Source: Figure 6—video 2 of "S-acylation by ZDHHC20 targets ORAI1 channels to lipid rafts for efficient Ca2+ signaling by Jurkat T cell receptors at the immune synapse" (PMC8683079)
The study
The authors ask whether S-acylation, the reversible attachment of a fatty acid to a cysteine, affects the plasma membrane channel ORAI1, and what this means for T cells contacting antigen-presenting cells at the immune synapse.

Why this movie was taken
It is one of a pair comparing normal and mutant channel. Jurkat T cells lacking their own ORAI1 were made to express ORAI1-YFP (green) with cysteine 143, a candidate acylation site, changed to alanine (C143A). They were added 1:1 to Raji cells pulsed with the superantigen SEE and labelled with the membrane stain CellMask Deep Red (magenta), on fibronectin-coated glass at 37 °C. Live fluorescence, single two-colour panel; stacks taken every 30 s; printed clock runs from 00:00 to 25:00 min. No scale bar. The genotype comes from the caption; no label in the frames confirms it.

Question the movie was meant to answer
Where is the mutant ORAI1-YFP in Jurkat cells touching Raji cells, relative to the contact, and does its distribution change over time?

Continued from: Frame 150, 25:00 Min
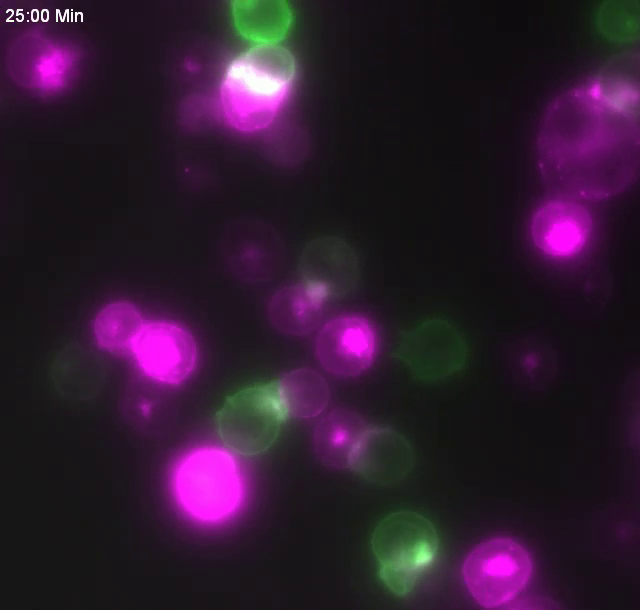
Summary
A T cell recognising superantigen on a B cell adheres, spreads by actin assembly and builds a synapse, where ORAI1 normally supplies the calcium that sustains activation. Here the C143A channel reaches the Jurkat surface, and cells form lasting contacts. One conjugate already exists at 00:00. By 01:30–02:30 its channel gathers into a band across the Raji face while its free edge dims; patches spread beyond the band from 04:30, draw back by about 07:00, and the band persists to 25:00.

Three synapses form from first touch in view. A faint Jurkat meets a small Raji cell at about 02:00, collects channel in spots by 02:30 and in a band by 08:30. A spiky Jurkat extends a labelled fan at 12:00–13:00, grips its partner with a channel-rich collar by 16:30, and narrows this to a neck after 21:00, probably by actomyosin contraction. A dimmer Jurkat captures another Raji cell between 14:00 and 16:30 and shows a channel line by 18:30–19:30. Other encounters separate, so proximity alone is not enough. Calcium and activation were not imaged.

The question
The mutant channel does collect at contacts, and its distribution changes as they form. CellMask does not inflate this: isolated heavily stained Raji cells add no detectable YFP signal. Contact-to-rear brightness in the faint pair rises from about 0.9 before contact to 1.6 at 02:30 and 2.8 by 16:30, then is about 2.3 at 25:00. In the spiky cell's pair it goes from about 1.1 at 13:00 to 2.2 at 16:30 and stays near 2.3–2.4. The dimmer pair peaks near 2.4 at 19:30 and falls to 1.6. A pair at the field edge goes from 0.9 at 02:00 to about 3 at 13:00 and 2 at 25:00. The main contact goes from about 1.2 to at least 1.7 by 01:30, a lower limit because its signal clips. For comparison, tagged normal ORAI1 in bead-stimulated Jurkat cells also accumulated biphasically, peaking at 15 min (PMC8583858). Ruffled or folded membrane could supply part of these rises, since no neutral Jurkat membrane marker is present.

So loss of C143 does not abolish concentration at the contact. Whether it weakens recruitment cannot be judged here. In the normal-channel movie, two late pairs carry channel at the contact but also at the far pole, so contact and rear are often similarly bright; the few cells and different display and background prevent ranking the two channels.

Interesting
1. The small Raji cell in the faint pair keeps its brightest CellMask-stained region on the Jurkat side, within about 30° of the partner at every time measured from 01:30 to 25:00, even as the cells turn. An endosomal pool polarised to the synapse is possible, but membrane layered at the contact is too; confidence is moderate. An endosome or centrosome marker in the Raji cell would test it.

2. Raji surfaces lose CellMask faster than their interiors. In one unpaired pale Raji the rim outshines the interior at 01:30, but by 13:00 the centre is brighter, and by 25:00 about three times brighter. Endocytosis is probable, though the central signal also falls, so bleaching, dye loss or focus could reveal a pre-existing pool. Endocytosis inhibitors would help.

3. Paired Jurkats may acquire Raji membrane. The main and second-pair Jurkats show a thin CellMask outline, and the second pair keeps a bright CellMask bar at its contact while the Raji body fades. This could be trogocytosis or dye diffusion; the spiky cell's outline did not measurably brighten on pairing, so confidence is low. A tagged Raji membrane protein would distinguish these.

4. The spiky Jurkat became smooth as it spread at 13:00, and short spikes returned by 25:00. Signalling may redirect actin or relax the cortex away from the contact. The change is clear, its cause uncertain. Imaging F-actin and phospho-ERM, with and without SEE, would test it.

